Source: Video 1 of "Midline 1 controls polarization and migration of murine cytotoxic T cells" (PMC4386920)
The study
The authors ask where Midline 1 (MID1), a microtubule-associated ubiquitin ligase, is found in migrating mouse cytotoxic T lymphocytes (CTLs), and whether it affects their shape and migration.

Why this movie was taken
It is part of the localization experiment. CTLs were generated from splenocytes of P14 T-cell-receptor transgenic mice lacking MID1 (P14MID1-/-) and transfected with a plasmid encoding MID1-GFP. Green is MID1-GFP; grey is the transmitted-light image, which also shows cells without clear green signal. Live cells on poly-L-lysine coated coverslips, confocal microscope, 63x oil objective, single panel, 50 frames. Scale bar (red, bottom left) 10 µm. The clock at bottom right runs from 00.0 to 06.6; the caption says seconds, but the Methods give one image every 5 s, so its unit is unsure.

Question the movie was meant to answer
Where in the cell is MID1-GFP found as a CTL migrates, and does its distribution change over time?

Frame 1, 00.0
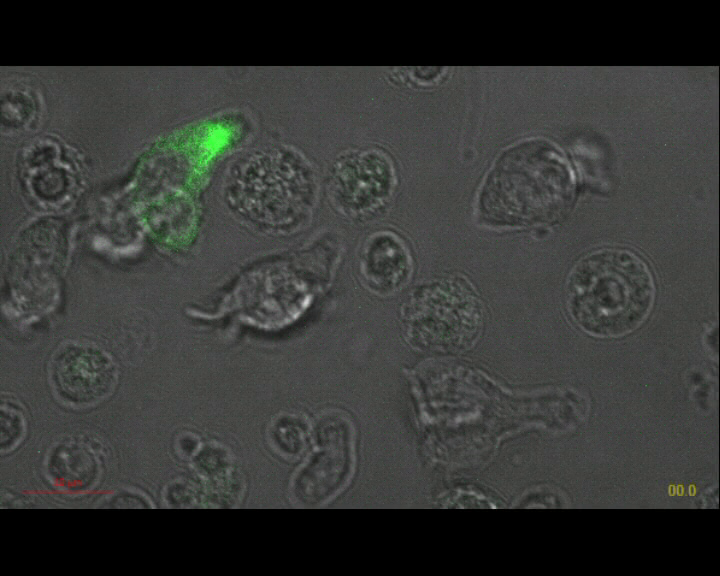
A migrating cytotoxic T lymphocyte is a polarized cell: actin polymerization pushes out a front, the nucleus fills most of the cell body, and myosin contraction pulls in a narrow rear, the uropod. In crawling T cells, the microtubule-organizing centre typically sits behind the nucleus, toward the uropod, with microtubules, Golgi and granules gathered around it. MID1 binds microtubules and, as a ubiquitin ligase, promotes turnover of targets including the catalytic subunit of the phosphatase PP2A, so its position could determine where it acts. These CTLs lack their own MID1, so MID1-GFP is the only MID1 present, though plasmid expression may exceed natural levels.

One cell clearly expresses the protein and is already polarized. MID1-GFP is densest in its tapered end, weaker through the cytoplasm, and excluded from two rounded areas, perhaps a lobed nucleus or a nucleus and a large vacuole; a second overlapping cell is also possible. The taper suggests a uropod containing the organizing centre, and the ruffled membrane beyond the opposite end could be its front or a neighbour. Only movement can settle which end leads. Nearby unlabelled cells also have elongated, tailed shapes, while round granular ones look non-migratory, perhaps dying, their faint signal probably autofluorescence.

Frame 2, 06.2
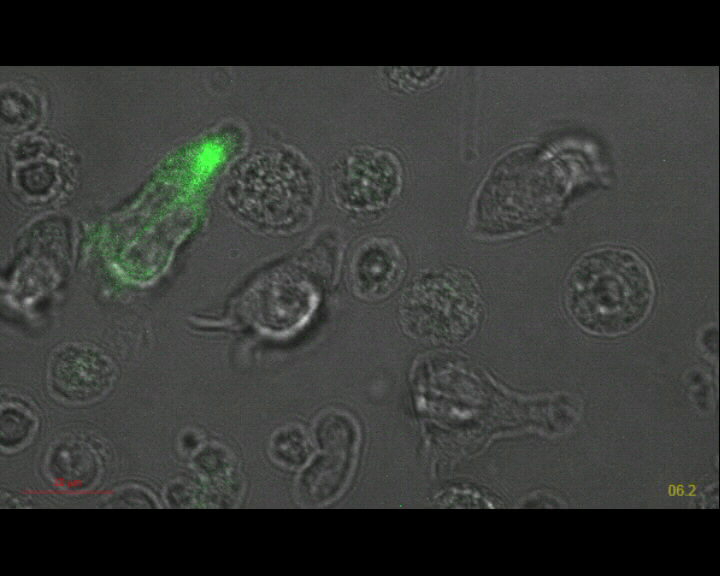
The cell has pushed its broad end forward by about 5 µm, while the tapered end has moved only about 2 µm the same way. The cell is therefore longer and straighter, and the tapered end is its rear. The ruffled membrane at the broad end now carries faint MID1-GFP, which favours it being this cell's own front rather than a neighbour's. The clear areas have moved forward and lengthened, as a deformable nucleus would when carried into the advancing body.

The dense MID1-GFP patch is still behind them, having shifted forward with the rear rather than relocating to the front. That fits retention around a rear organizing centre, though no microtubule marker confirms it. Limited rear movement suggests that adhesion to poly-L-lysine or weak contraction holds the uropod back.

Unlabelled neighbours reshape their ruffles with little net travel. The clock step of 6.2 matches the roughly 5 s imaging interval, so it counts seconds. An advance of 5 µm in that time, with the rear hardly following, is probably rapid protrusion of the front rather than sustained crawling of the whole cell.

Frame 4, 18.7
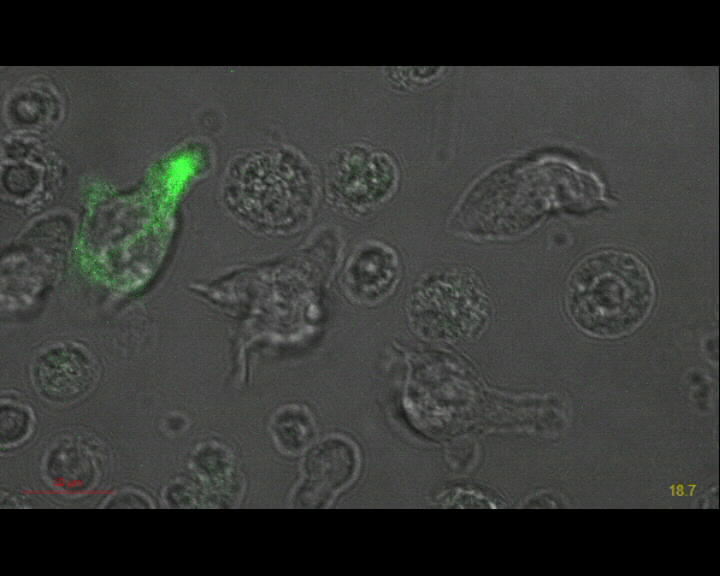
The cell now brings its rear forward. By clock 12.5 its body has widened and a narrow neck has formed behind the clear areas, while the uropod has barely moved. By 18.7 the uropod has advanced about 3 µm, the front only 1-2 µm, so the cell is shorter and broader. Myosin contraction probably squeezes the cytoplasm and nucleus forward, then pulls in the rear as its adhesions release.

The dense MID1-GFP patch travels with the uropod and stretches into the neck, with a fainter strand between the clear areas. This would fit MID1 on microtubules running forward from a rear organizing centre, though thicker cytoplasm there could contribute. The weak signal at the front follows a new lateral protrusion, so leading membrane receives MID1-GFP without becoming enriched.

An unlabelled neighbour also extends a new arm, so such remodelling does not require MID1-GFP.

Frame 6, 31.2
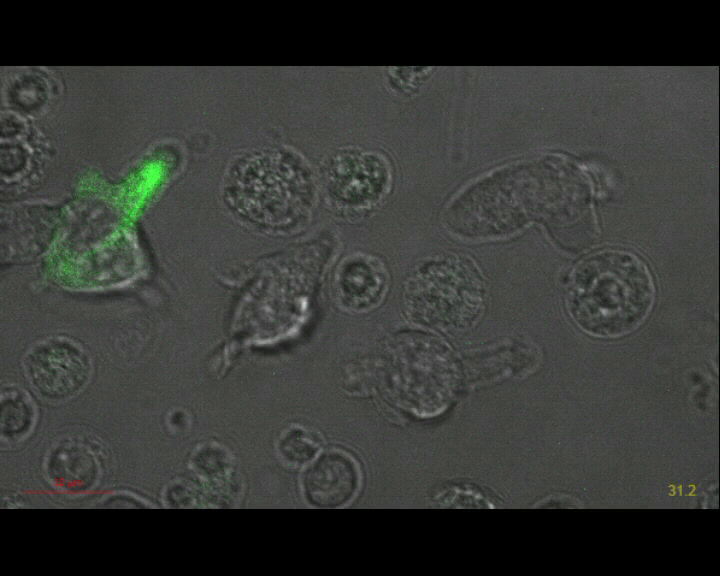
The cell now moves as a whole while turning. Its weakly MID1-GFP-positive front corner and its uropod each advance about 3-4 µm, oblique to the previous axis, so protrusion and rear release now keep pace. With both ends travelling together, this is crawling at roughly 15-20 µm/min, fast but plausible for a T cell.

Dense MID1-GFP stays in the rear. It is compact at clock 25.0, then elongates through the neck and continues as a weaker strand between the clear areas toward the front. This could be a microtubule bundle aligning in the narrowing neck, or simply cytoplasm being squeezed there. The uropod's extreme tip is dimmer, so the signal does not fill the rear evenly. Both clear areas travel with the cell, making an overlapping second cell less likely.

An unlabelled neighbour also crawls, extending a blunt front as its tail follows; another retracts a side arm. Such motility therefore does not need detectable MID1-GFP.

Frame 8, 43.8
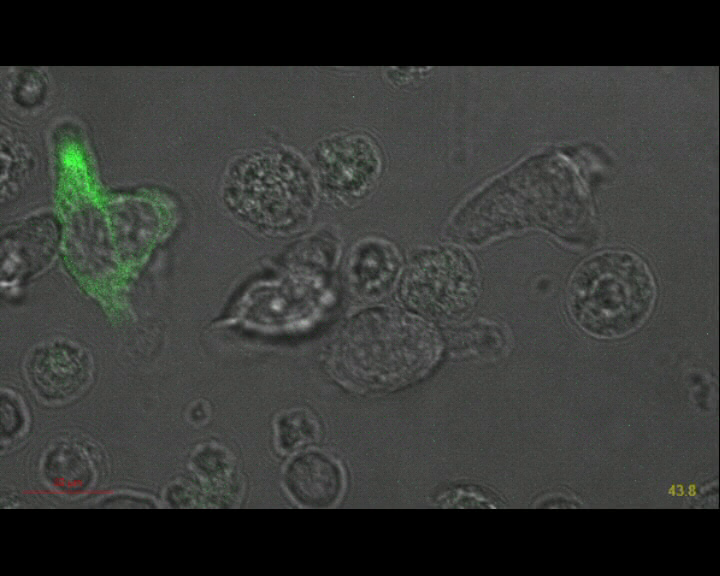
The cell turns by swivelling with its polarity intact. Uropod, clear areas and weakly MID1-GFP-positive front rotate together by roughly 60°, mostly after clock 37.5, while the body advances little. In one interval the dense patch swings about 7 µm sideways and the uropod tip about 9 µm, too fast for ordinary crawling, so rear adhesions had probably released, letting elastic tension or cortical contraction pivot the cell. Contact with the neighbour beside it may have helped.

Dense MID1-GFP swings with the uropod. Its brightest part shrinks to a small core just short of the tip, while the surrounding signal stays drawn out through the neck into a strand between the clear areas, as expected if MID1 stays on a microtubule array that turns with the nucleus; no marker tests this. The front narrows into a faintly labelled protrusion without enrichment.

The clear areas now lie side by side with similar granular texture, favouring two nuclei or lobes over a vacuole.

An unlabelled neighbour crawls 4-5 µm with its tail following, and another broadens its flank, so motility and reshaping again occur without detectable MID1-GFP.

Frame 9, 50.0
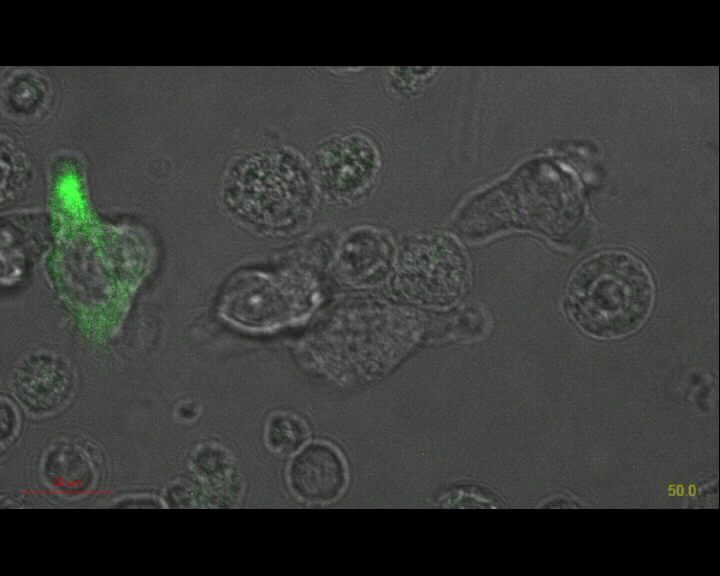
The cell stops swivelling and crawls along its new axis. The uropod advances about 4 µm and the front 3 µm, shortening the cell slightly, while the side lobe beyond the second clear area draws in about 2 µm. Released rear adhesions and myosin contraction probably push the contents into the front, which is broader and more evenly filled with MID1-GFP, though still far dimmer than the rear.

MID1-GFP travels with the uropod and becomes brighter and more compact there. It may be gathering around a rear organizing centre, but a contracting uropod or a focus shift could also concentrate the signal. The strand between the clear areas is now diffuse and signal overlies the second area, so that area may have tilted beneath labelled cytoplasm; this weakens the case for a stable microtubule bundle and for two separate nuclei.

A large unlabelled neighbour crawls about 3 µm with its tail following, and another retracts its pointed end, again without detectable MID1-GFP.

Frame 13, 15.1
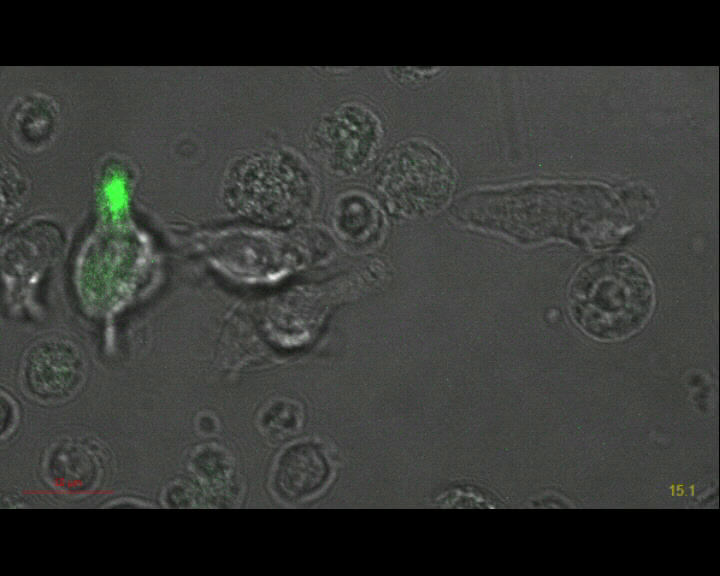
The cell's broad front collapses while its rear identity persists. Up to clock 02.5 the front is a rounded lip of weak MID1-GFP around the clear areas. By 15.1 it has shrunk to a thin spike without clear signal, and the body is rounder and taller. Actin protrusion has probably stalled while cortical contraction rounds the body, leaving the spike as a retraction fibre or a thin remaining protrusion. An unlabelled neighbour's thin process meets the cell's flank around 02.5-08.8, so contact may have triggered this, though partial detachment could too.

Dense MID1-GFP remains in the uropod, which is pulled about 4 µm sideways after 08.8, so rear enrichment does not need a broad front. The signal over the body becomes dim and diffuse and no longer outlines the clear areas, and the cell's total signal falls by about half between 02.5 and 15.1. A simple redistribution inside the focal plane would have conserved it, so the rounding body is probably lifting partly out of focus.

Another unlabelled CTL extends its front about 6 µm with its tail nearly fixed, becoming slender without detectable MID1-GFP.

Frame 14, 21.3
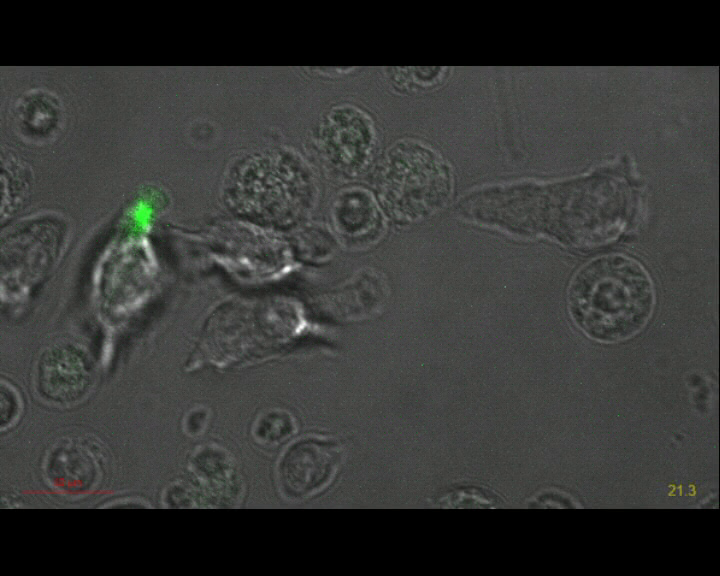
The MID1-GFP-positive cell pivots on the spot and reworks its uropod without resuming crawling. The uropod tip swings about 5 µm sideways and toward the body, which shifts only about 2 µm, so cell length barely changes. Dense MID1-GFP moves with the uropod but now sits at its base, next to the neck, while a rounded, weakly labelled lip spreads beyond it. The lip could be a bleb pushed out by contraction or an early protrusion that would begin a polarity reversal; the cell has not moved that way, so reversal is only a possibility.

Signal over the body fades further within one interval, too fast for protein turnover, so a change in tilt or focus is likelier than redistribution.

The opposite spike persists and its tip shifts outward about 2 µm, so it may be a thin protrusion or a carried process rather than an anchored retraction fibre.

One unlabelled CTL fills its thin front with cytoplasm and advances about 4 µm; the slender one broadens its front into a fan over a fixed tail.

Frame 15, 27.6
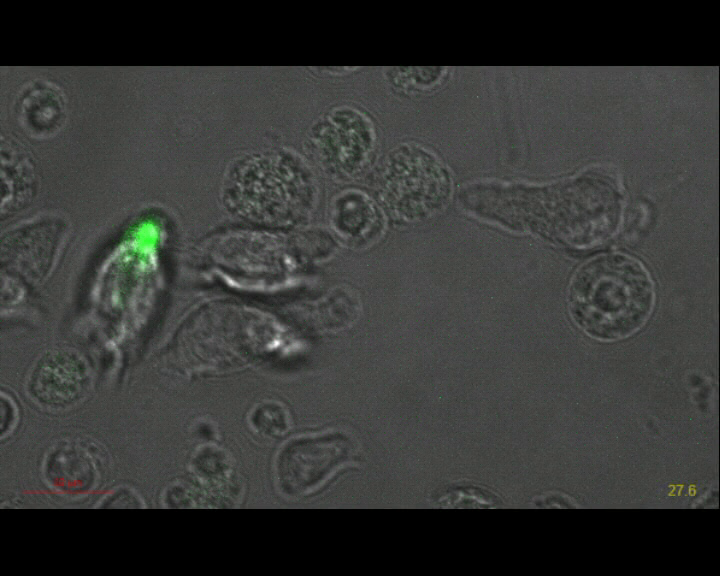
The MID1-GFP-positive cell starts to move again, toward its spike, by drawing in its uropod. The uropod advances about 2.5 µm and the narrow neck disappears into a smooth spindle, while the opposite end of the body spreads about 2 µm along the spike's base. Myosin contraction probably pulls the rear in and pushes cytoplasm forward; one interval cannot establish sustained crawling. The weakly labelled rear lip shrinks to a small dim cap, which favours a transient bleb over the start of a polarity reversal.

Dense MID1-GFP advances with the uropod and remains at its base. Weaker streaks now run from it into the body, consistent with microtubules passing around the nucleus, but labelled cytoplasm forced through the shortened neck or a focus change could look the same.

The unlabelled neighbour's thin process withdraws from the labelled cell. Another neighbour spreads a thin front as its tail shortens, and the slender CTL's fan partly retracts, leaving a small rounded lobe at its leading edge.

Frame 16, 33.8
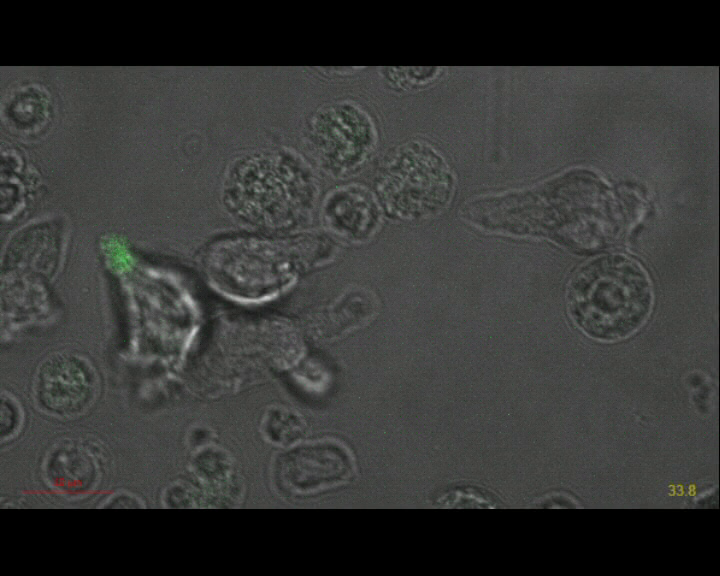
The MID1-GFP-positive cell swivels again, about 30-35°, and rebuilds a broad front. The uropod swings 4 µm to one side while the body and front shift a similar distance to the other, toward the unlabelled neighbours, so cell length hardly changes. A wide, ruffled margin without clear MID1-GFP replaces the spike, probably through renewed actin protrusion. The neck reappears as the body widens, so the earlier smooth spindle was transient.

MID1-GFP remains confined to the uropod, which keeps its identity through another turn. The signal is dimmer and more diffuse, reaches the tip, and is almost absent from the body. Loss within about 6 s, with altered body contrast, favours a lifted or tilted cell leaving the focal plane over protein turnover. The vanished streaks therefore neither confirm nor exclude microtubules.

One unlabelled neighbour rounds up; another spreads a thin front while its knob-like rear swings outward. The slender CTL renews its ruffled front.

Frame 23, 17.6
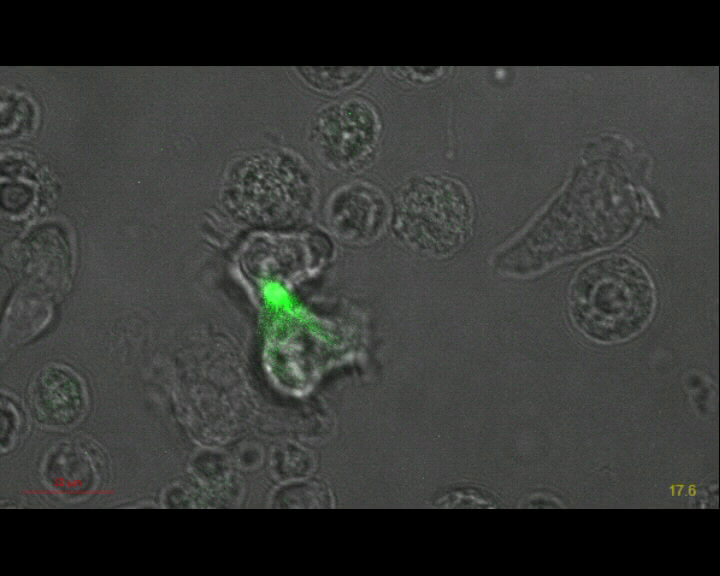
The MID1-GFP-positive cell abandons its old front, passes a neighbour and repolarizes sideways. The ruffled margin is lost by 52.6 as the body rounds into a pear, so that front was transient. Between 52.6 and 11.4 the rounded, refractile body overlaps the flattened unlabelled neighbour as the two exchange sides, so it is probably climbing over it. By 11.4 a new protrusion leaves its flank, broadening into ruffles by 17.6, probably through local actin polymerization. The body travels about 15 µm in 44 s, roughly 20 µm/min.

Dense MID1-GFP stays in the uropod, now trailing the new front obliquely. It recovers by 46.3, dims again at 58.9 and recovers once more, while the body stays almost dark until it returns to focus at 17.6. Such quick, repeated loss and return supports a cell riding above the focal plane. At 17.6 streaks fan from the patch around the clear area toward the new front, as microtubules radiating from a rear organizing centre would, though refocused cytoplasm remains possible. The uropod abuts a neighbour's tapered end, but enrichment preceded this contact.

The slender unlabelled CTL turns its front and draws its tail in, again without detectable MID1-GFP.

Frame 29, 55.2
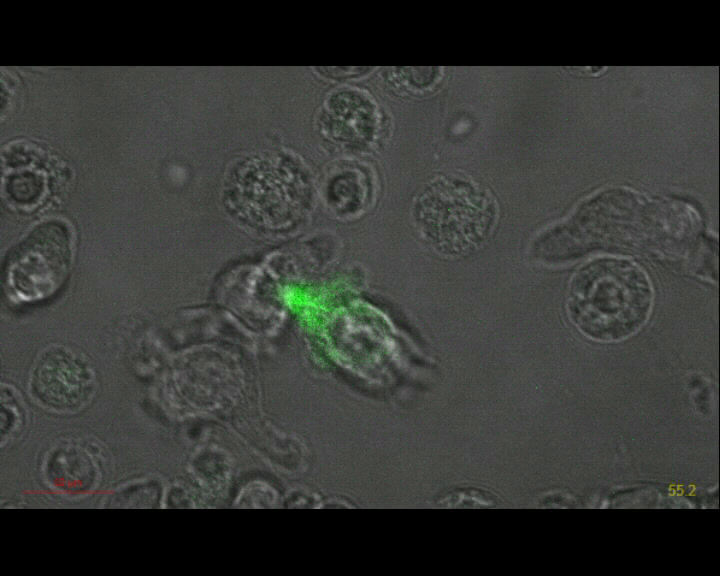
The MID1-GFP-positive cell tries two fronts, abandons both and swings onto a third axis. The flank protrusion fills into a broad lobe by clock 23.9, and a pointed protrusion joins it at the far end of the body by 36.4. Both shrink from 48.9 as ruffles without clear MID1-GFP appear beyond the body. Competing sites of actin assembly probably coexist until one dominates. The body moves about 8 µm, pivoting roughly 45° around a uropod that shifts only about 2 µm and stays against its neighbour, so adhesion there or to the substrate may tether it.

MID1-GFP enters both protrusions diffusely, as labelled cytoplasm would, but remains densest in the uropod. The patch loosens, recompacts by 48.9, then spreads as a wedge alongside the body, which fits microtubules from a rear organizing centre without proving them. One ringed clear area now suggests a single nucleus.

The flattened unlabelled neighbour draws out a long, knobbed tail; the slender CTL crawls onward, its tail advancing about 4 µm.

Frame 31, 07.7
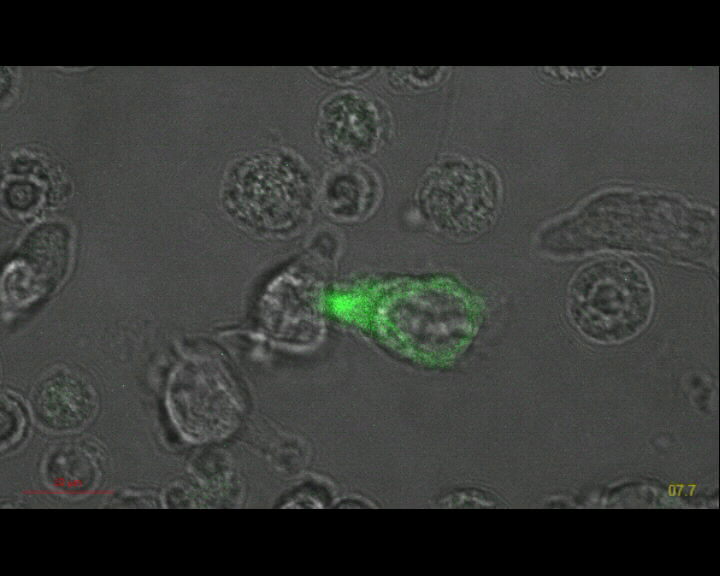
The MID1-GFP-positive cell finishes its turn and crawls along the new axis. By clock 01.5 its nucleus and front have swung about 5 µm while the uropod advances less than 2 µm. By 07.7 uropod and body have each moved roughly 3-4 µm further, so rear release now keeps pace with protrusion. The thin ruffles give way to a broad, rounded front, probably as contraction and flow push cytoplasm into it.

Dense MID1-GFP moves with the uropod. A weaker, streaky rim now surrounds one large, textured clear area. This could be a single nucleus, or one lobe or nucleus in focus while the second clear area seen in the first minute lies above or below it. The rim would fit microtubules splaying around the nucleus from a rear organizing centre, but cytoplasm squeezed into a thin perinuclear layer would look similar. The front is labelled, not enriched.

The neighbour touching the uropod also moves about 4 µm the same way, leaving a thin process behind, so it is either towed or crawling, and was not a fixed anchor. The flattened neighbour rounds up as its knobbed tail thins.

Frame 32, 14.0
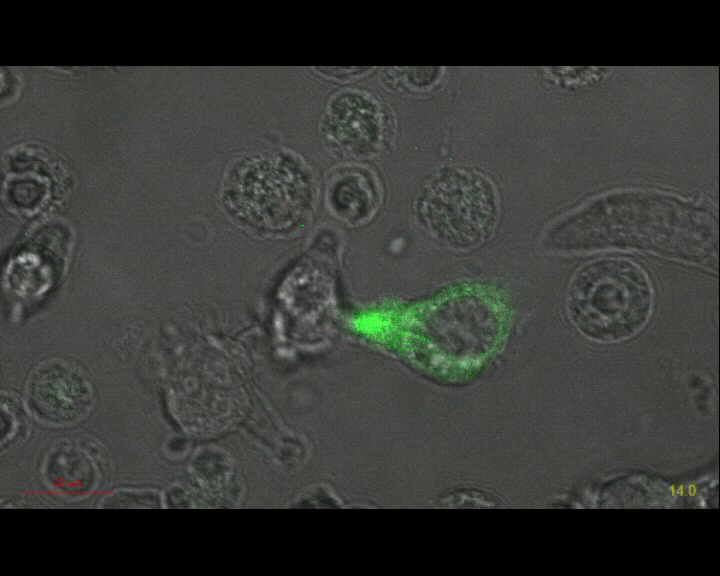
The MID1-GFP-positive cell keeps crawling along its new axis with front and rear in step. Uropod, body and front each advance about 3.5-4.5 µm, so length barely changes and rear release is matching protrusion. The body rounds into a teardrop and the nucleus becomes less elongated, probably as contraction shifts cytoplasm forward behind a smooth front.

Dense MID1-GFP travels with the uropod and its core brightens just short of the tip. A fine strand runs from it along one side of the nucleus, past vesicle-like granules, as expected of microtubules from a rear organizing centre, though squeezed cytoplasm could still explain it. The front carries a thin, even rim without enrichment.

The contact with the neighbour narrows to a point. That neighbour draws in its far side about 2.5 µm while its upper lobe stays put, which favours active reshaping over simple towing. The flattened neighbour spreads a ruffled margin again, so its rounding was transient.

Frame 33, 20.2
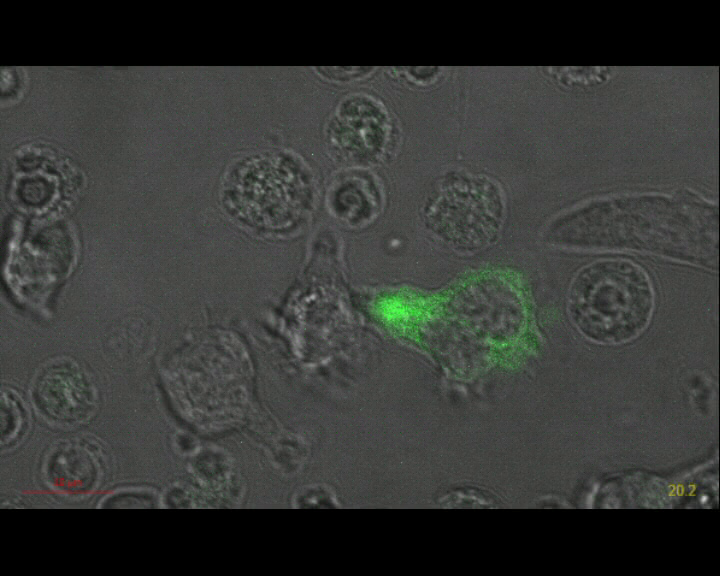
The MID1-GFP-positive cell keeps crawling while its front flares sideways. The uropod patch and leading edge each advance about 3 µm, so rear release still matches protrusion. The smooth, rounded front becomes broader and angular, with a labelled corner and a small ruffle without clear MID1-GFP on its flank, probably as new actin assembly spreads beyond the old tip.

Dense MID1-GFP travels with the uropod but becomes dimmer and looser, grading into the neck. The fine strand is no longer distinct, and signal at the new corner resembles cytoplasm filling a protrusion more than enrichment.

Two textured clear areas are visible again. A lobed nucleus turning through the focal plane is likely, though two nuclei remain possible.

The touching neighbour spreads a ruffled body away from its nearly fixed upper lobe, which narrows into a tail, further supporting active crawling over towing. The flattened neighbour loses its ruffles again.

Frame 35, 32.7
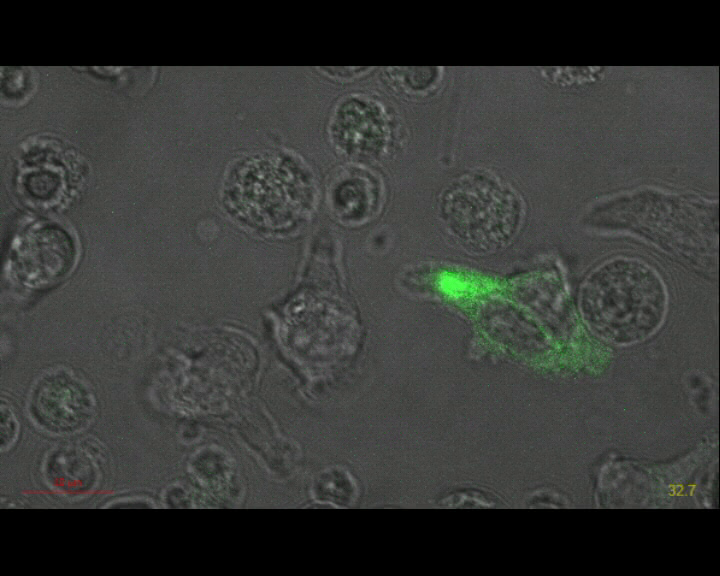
The MID1-GFP-positive cell breaks free of the neighbour behind it and crawls faster. The front advances first, about 4 µm by clock 26.5, while the uropod patch moves only about 2 µm. The patch then jumps about 5 µm, opening a gap to the neighbour, as expected if a lagging rear adhesion gives way and stored tension and contraction pull it in. The front spreads past a round cell on one side, while a folded ruffle with little MID1-GFP forms where the body approaches that cell, so the obstacle may be deflecting protrusion.

Dense MID1-GFP brightens and compacts ahead of a nearly unlabelled uropod tip, so it does not simply fill the rear. A narrow, straight strand reappears from it between two elongated clear areas to the diffusely labelled front. This strengthens the case for microtubules running through a nuclear cleft or between two nuclei, though squeezed cytoplasm remains possible.

The neighbour left behind keeps its tail and rounds its body; the flattened one re-spreads a thin margin, both without detectable MID1-GFP.

